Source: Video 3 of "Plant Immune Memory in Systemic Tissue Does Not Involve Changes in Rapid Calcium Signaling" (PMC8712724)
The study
The authors use the fluorescent calcium reporter R-GECO1-mTurquoise in Arabidopsis to ask how cytosolic calcium responds to the bacterial peptide flg22, locally and in distant (systemic) leaves of plants with or without an earlier immune stimulus.

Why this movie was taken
It compares systemic leaf disks from two pre-treatments. Both are from 6-week-old plants of the reporter line in wild-type background. Three other leaves were infiltrated with 10 mM MgCl2 (mock; left, T = mock-triggered) or 200 nM flg22 (primed; right, PT = primed-triggered). Two days later a 4 mm disk was cut from a systemic leaf, rested overnight, and given 200 nM flg22. Only R-GECO1 (brighter when calcium rises) is shown, by fluorescence stereomicroscope, in false colours from low (dark blue) to high (white); per the methods, signal is normalised to the time of flg22 addition. Images every 4 s; printed clock (read as min:s) 00:00 to 39:52. Scale bar length not given in the available text.

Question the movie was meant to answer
How does calcium signal behave over time and space in each disk after flg22, and does it differ between the pre-treatments?

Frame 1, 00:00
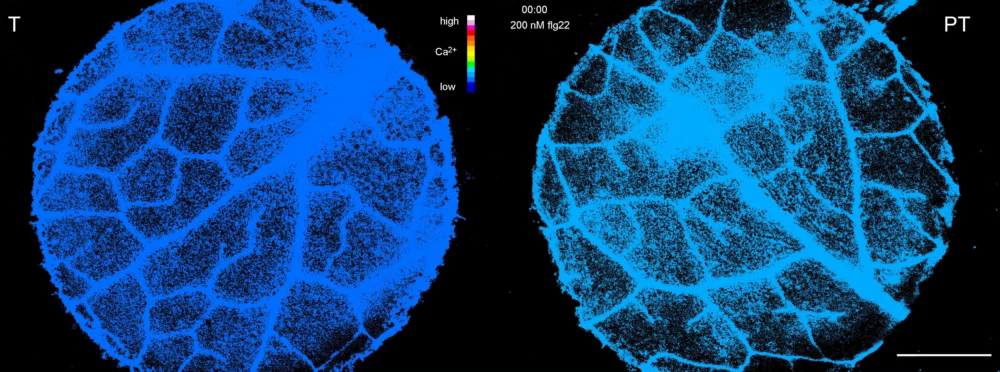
Each disk is a piece of living leaf in which a branching vein network encloses islands of epidermis and mesophyll. Its cells normally keep cytosolic calcium very low, near 100 nM, with pumps moving it out to the wall, vacuole and ER. From other work, flg22 binds the receptor FLS2, which recruits BAK1. Kinases such as BIK1 then help open plasma-membrane calcium channels, and calcium enters within minutes, feeding calcium-dependent kinases and the oxidative burst. R-GECO1 reports that rise as its calmodulin domain binds calcium.

The experiment asks whether leaves that never received the first flg22 treatment have nonetheless been altered by a signal from those that did, so that a second dose evokes a different calcium response.

At flg22 addition, both disks are at their reference state. Each is uniform, with no wave, hotspot or raised cut rim, but this follows from normalising to this moment, so it cannot show whether wound calcium from cutting had subsided overnight. For the same reason, the slightly higher display level of the primed disk cannot be read as higher resting calcium. The continuous veins and speckled areas between them probably reflect where reporter signal is strong enough to survive masking, not calcium differences.

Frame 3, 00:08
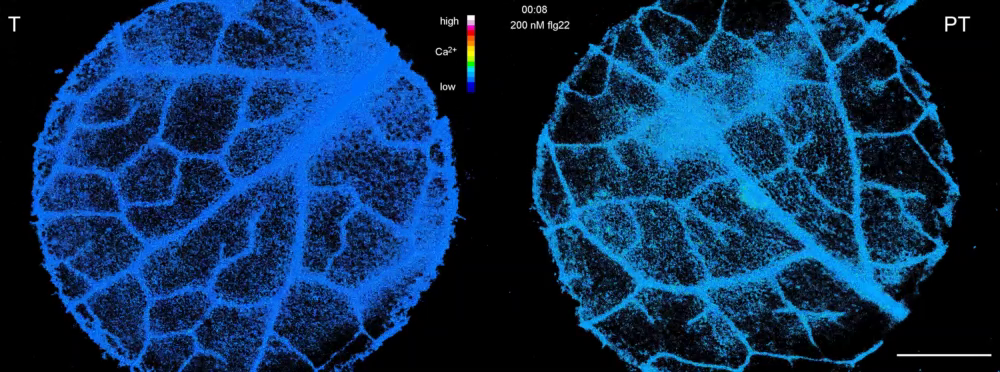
Neither disk has mounted a general calcium response yet, as expected 8 s after flg22 addition. The peptide must still pass through the cut edge, stomata or cuticle to reach FLS2 on living cells, and channel opening follows receptor activation. In other Arabidopsis leaf work, calcium averaged over the tissue peaks about 2 to 3 min after a higher dose, 1 µM flg22 (PMC7662696).

The veins and the tissue between them stay near their starting levels in both disks, with only grainy scatter and thinner signal between the veins, probably pixel noise after normalisation rather than cells losing calcium. One small patch on the primed disk's main vein reads slightly higher at 4 s and still at 8 s. It starts too soon for peptide to have reached many cells, so it could be a weak local rise from the mechanical disturbance of adding liquid, or a slight optical change, and it has not yet spread.

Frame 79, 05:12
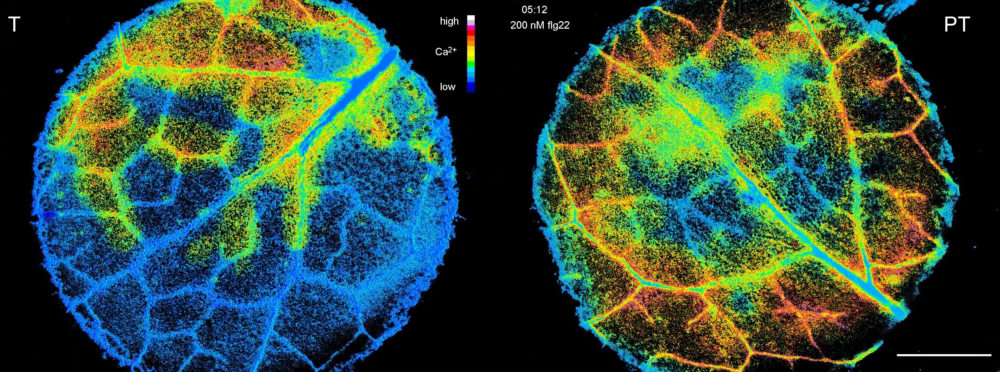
Flg22 perception is now driving calcium entry in both disks, starting as scattered foci rather than everywhere at once. The first cells fire at similar times, near 00:50 in the primed disk and 01:00 in the mock, so the earliest perception steps look alike. What differs is how many sites join. Primed foci are already widespread toward the periphery by 01:08. Mock foci are fewer, but by 01:24 they dot the upper half, and by 01:48 they merge along its upper left margin. Foci widen at roughly 1 µm/s (from the 4 mm disk), far slower than wound calcium waves reported elsewhere. That pace fits peptide diffusing through the wall space from entry points such as stomata, or a slow cell-to-cell relay, perhaps involving RBOHD-made ROS.

By 05:12, about 80% of the primed disk has responded, with its centre lagging, against about 40% of the mock disk. Responding mock patches reach similarly high levels, so the difference so far is recruitment. Priming could raise sensitivity, but uneven peptide access could also explain it in one pair. Main-vein cores and cut rims stay low.

The early primed vein patch grows along the vein edge for about 2 min. Its core then falls below its start while its rim stays raised, perhaps because a few disturbed cells lost reporter.

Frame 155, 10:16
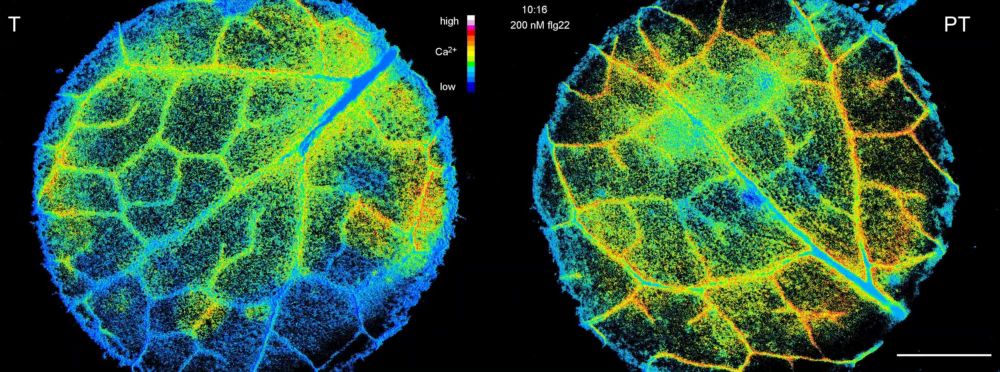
The mock disk is still recruiting cells while its first responders already clear calcium, so its average sits near a broad maximum, whereas the primed disk's average peaked at about 6:30 and is declining slowly. The mock disk's upper patches fall from near-peak to intermediate as the response fills the middle and follows the right margin. This staggering suggests each patch runs its own rise and fall, with pumps such as ACA8/ACA10 and receptor desensitisation probably driving the decline, which has not reached baseline.

New mock foci keep igniting in quiet tissue. One, ahead of the main front, grows from a speck to most of its vein-bounded island, again at about 1 µm/s. Separate ignition favours local peptide entry over one continuous wave, though local spread could still involve a relay. Much of the lower mock disk remains near baseline at 10 min.

The primed disk has nearly filled its centre, more weakly than its periphery. Islands on both sides of the main vein are only now responding. The dark pocket between them, on the main vein, lies below its own start, so it is not simply a weak response; resting calcium has little room to fall, and local loss of reporter is likelier. The primed periphery also declines, yet stays higher than the mock's early patches, so duration may differ as well as recruitment. However, its higher starting display level could contribute.

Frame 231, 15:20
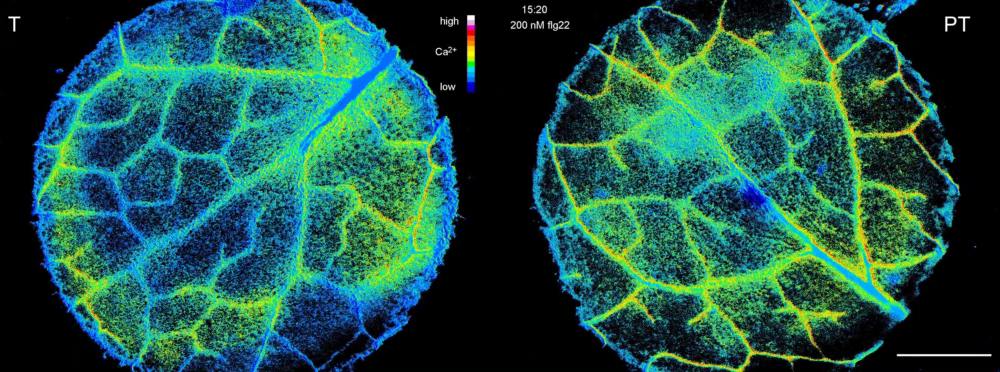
Calcium removal now outpaces entry across most of both disks, although the mock disk is still recruiting cells. Its upper-left and central tissue sinks smoothly, the earliest responders furthest, but has not yet returned to baseline. Meanwhile, the quiet pocket inside the right-hand response fills by about 13 min, and the lower-left foci widen and join across neighbouring vein-bounded islands, with a new speck igniting there at about 13 min. The sector beside the lower right margin stays near baseline even with responding cells next to it. This weakens the idea of a relay that must spread, and fits limited peptide access or low local competence.

The primed disk declines more in unison, as expected from its more synchronous start, with its centre falling ahead of the peripheral veins. The late islands beside its main vein pass their own peaks at about 12 to 15 min. It remains above the mock's spent regions despite responding earlier, consistent with longer elevation, though its starting offset still matters.

The pocket on the primed main vein darkens further as the surrounding tissue falls. The disk has hardly moved since flg22 addition, so a local change in reporter or optics is likelier there than a calcium change.

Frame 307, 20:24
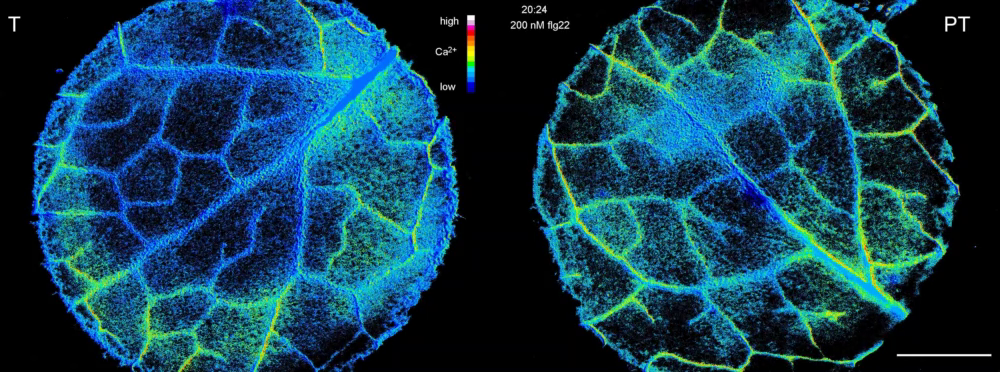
Both disks are now mainly restoring low cytosolic calcium, with no clear second rise in tissue that has already responded. In the mock disk, the upper and central islands sink steadily to about baseline, the right-hand response follows, and the late-igniting lower-left islands stay high. Recovery thus roughly repeats the order of recruitment, as expected if each patch runs its own clock through channel closure, calcium pumping and probably FLS2 desensitisation or endocytosis. Recruitment has slowed but not stopped. The vein bordering the lower-left response rises strongly for the first time between about 15 and 18 min, and a small focus ignites at about 17 min inside the quiet lower-right sector, so those cells can respond.

The primed disk also falls, its centre ahead of its periphery, but it has stayed raised longer. A typical primed region spends about 12 min above half of its own rise, a mock region about 8. The gap holds in veins and islands, and between regions that started in the same early minutes, so the starting offset alone does not explain it. Slower removal, slower desensitisation or a richer peptide supply could.

Paired dark and bright edges now line the primed main vein, and mock veins look embossed. Slight tissue movement against the reference, a few micrometres by now, probably explains these.

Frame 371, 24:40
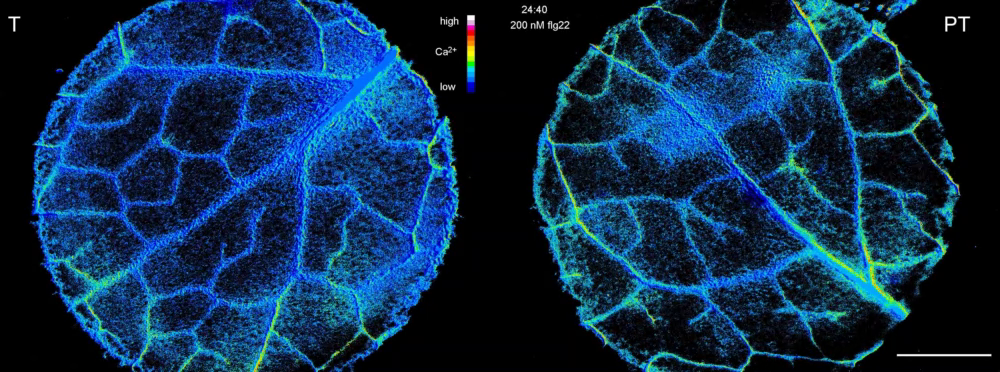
Calcium clearance still dominates both disks, but a few sites now run against it. The mock disk's lower-left and right-hand responses sink toward the level of its spent centre. The primed periphery also falls, and the margin veins stay highest.

Inside the primed disk, cells at a small vein junction near the main vein raise calcium again, having first responded late, with a peak at about 12 min. The second rise builds from about 21 min, extends along the adjoining vein into nearby tissue and persists to 24:40 while surrounding islands fall. Such local growth is hard to explain by tissue movement alone. It may reflect late peptide arrival, cells regaining responsiveness, or an endogenous damage signal; the movie cannot separate these.

In the mock disk, the quiet lower-right sector is finally being recruited: its marginal veins climb clearly and the adjoining tissue modestly, more than 20 min after flg22. That sector is therefore competent, which favours delayed peptide access over an inability to respond. This is a first response, unlike the primed junction's second. A faint speck at a central mock vein junction, in tissue that had already responded, is closer to the primed event, so late re-excitation is probably not unique to the primed disk.

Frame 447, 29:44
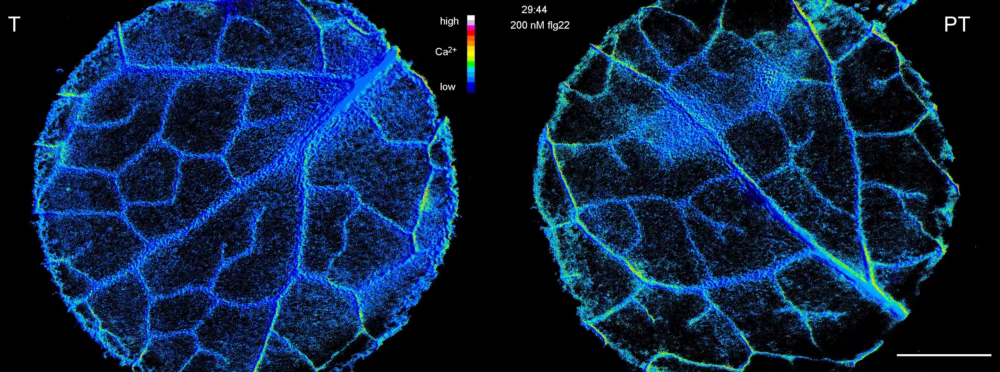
Both disks keep clearing calcium, but brief local rises now punctuate the recovery. The mock disk's lower-left islands fade to near the level of spent tissue by about 28 min. Its last-recruited veins beside the lower right margin peak at about 25:30 and are only partly recovered at 29:44, so the first response to flg22 is spread over almost the whole half hour in this disk. In the primed disk, the second rise at the vein junction subsides too, so it was a transient of about 9 min, shorter and more confined than the first response.

New rises appear mostly near the margins. In the mock disk, cells at a small right-margin vein loop peak around 25:30 and fade, then a segment farther along that margin rises from about 28 min. Left-margin vein sites brighten from about 27 min. In the primed disk, a lower-left vein branch peaks near 26:30, and a faint patch beside the main vein comes and goes.

Several sites lie in tissue that already responded, suggesting that some cells regain excitability. Damage peptides from the cut edge or residual flg22 could trigger them. Their presence in both disks gives no clear priming effect on these late events.

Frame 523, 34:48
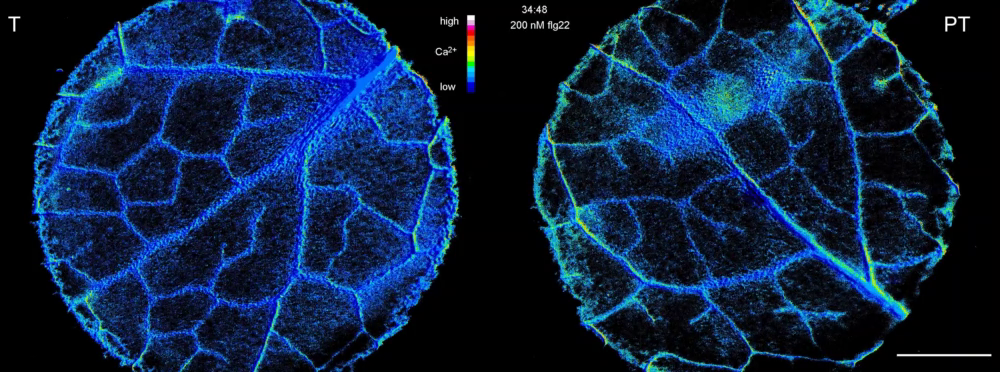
While most cells hold calcium near baseline, small groups are still starting second responses. The clearest begins inside a vein-bounded island beside the primed disk's main vein: a speck by 31:24 grows into a round patch roughly 0.45 mm wide, at nearly steady speed, about 1 µm/s. It spreads as fast as the first response, but reaches only an intermediate level, as expected if cells are partly desensitised.

Its cells had already responded to flg22, and lie away from the cut rim, so edge damage is a less likely trigger here. Near-constant outward spread hints at a relay, perhaps ROS or a damage peptide released by a few stressed cells, rather than simple diffusion. This reopens the relay idea I had downgraded.

A blind vein ending near the primed margin flares by 33:56, then fades except at its tip. In the mock disk, one left-margin site peaks near 32:16 and fades as cells near the next vein junction rise; relay and separate ignition both fit. Late activity therefore still occurs in both pre-treatments.

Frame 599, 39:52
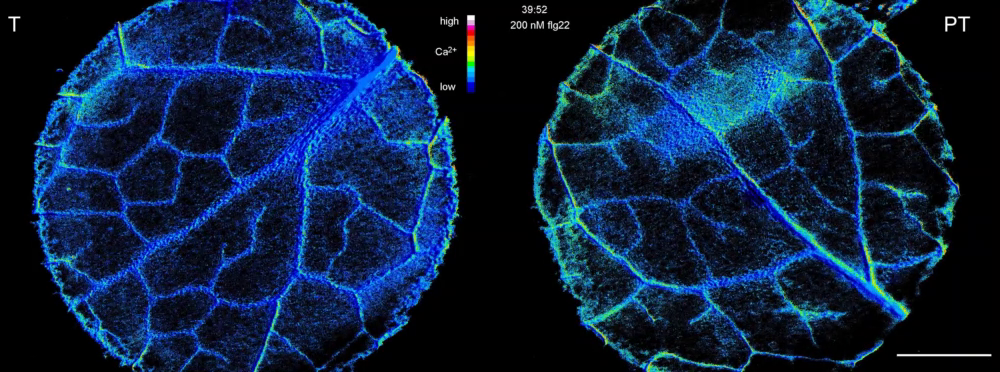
Calcium is still being pulsed locally 40 min after flg22, against a mostly recovered background. In the primed disk, the patch beside the main vein advances at roughly 0.5-1 µm/s until it fills much of its island. Its original centre then sinks while cells along the main vein and the far bordering vein rise. This outward-moving pulse, with clearance behind it, fits a relay of brief, self-limiting cell responses, though a diffusing trigger with desensitisation could look similar. Tissue across the main vein has not joined, so the vein may obstruct spread, or the movie ends first.

Some sites fire repeatedly. The mock right-margin loop flares again near 37:20, about 12 min after its earlier peak, then activity moves along the adjoining inward vein. The primed lower-left branch also flares again near 36:28, about 10 min after its first. Such intervals may reflect recovery of excitability or renewed triggering. Activity also travels along the upper left margin of both disks: around a small primed vein loop from about 36:30, and at mock margin veins from about 37 min.

Late pulses thus occur in both disks, over somewhat more of the primed one, mainly through the island pulse and its left margin. The clearest difference remains the primed disk's earlier, broader and longer first response, in a single pair with uncertain peptide access.

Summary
Leaf cells keep cytosolic calcium low. From other work, flg22 perception by FLS2 opens plasma-membrane calcium channels, then pumps and receptor desensitisation end the rise. Here both disks start at their reference state (00:00) and respond from scattered foci that widen at about 1 µm/s. The first cells fire at similar times, near 00:50 in the primed disk and 01:00 in the mock, but primed foci are more numerous and widespread. By 05:12 about 80% of the primed disk has responded, periphery before centre, against about 40% of the mock disk, whose lower half is mostly quiet. The primed average peaks at about 6:30, the mock average at about 9 to 11 min. The mock disk is still recruiting at 15:20, and its last sector, at the lower right, responds at about 17 to 26 min.

Recovery roughly follows the order of recruitment, so each patch seems to run its own rise and fall. By 20:24 both disks are mainly clearing calcium, and by 29:44 most tissue is near baseline. From about 21 min, small groups of cells in both disks raise calcium again, some repeatedly, and this continues to 39:52.

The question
Partly answered. In both disks, flg22 evokes a patchy, spreading rise, then patch-by-patch recovery and local late pulses. In this pair the primed disk is recruited sooner, more broadly and more synchronously (05:12), and its regions stay above half of their own rise for longer, about 12 against 8 min (20:24). Each region's rise is of similar size, and the first foci start almost together, so perception itself does not look clearly stronger. Late pulses occur in both, over somewhat more of the primed disk by 39:52. One disk per treatment cannot separate priming from differences in peptide access, leaf age or vein pattern. The mock disk's uneven, region-by-region filling, with its slowest sector still able to respond, suggests that access contributes.

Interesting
1. An outward-moving second pulse. In recovered primed tissue beside the main vein, a speck at 31:24 grows to fill much of its island by 39:52 while its origin sinks. This could be a self-limiting relay using ROS or damage peptides. The pulse is clear, the mechanism a guess. Test: repeat in *rbohd* and *pepr1 pepr2* mutants, with buffer-only disks.

2. Repeat firing. A mock right-margin loop peaks near 25:30 and 37:20, and a primed vein branch near 26:30 and 36:28. In other work, single leaf cells often answer flg22 with short calcium pulses that blur into one or two peaks when averaged (PMC12412779); these intervals are longer, so they may reflect a refractory period of a cell group. Confidence is moderate, with two late peaks at each of two sites. Test: record longer, wash out flg22 and re-dose at set intervals.

3. Low main-vein cores. They stay low at 05:12 while flanking tissue responds. In other work, FLS2 is dense around the vascular tissue and in vascular parenchyma but absent from sieve elements (PMC11864193), so the conducting core may not perceive flg22; poor peptide access or poorly reported signal could also hide a response. Confidence is low, since tissue movement also distorts veins later. Test: ratio R-GECO1 to mTurquoise by confocal, with fluorescent flg22 and a final ionophore.

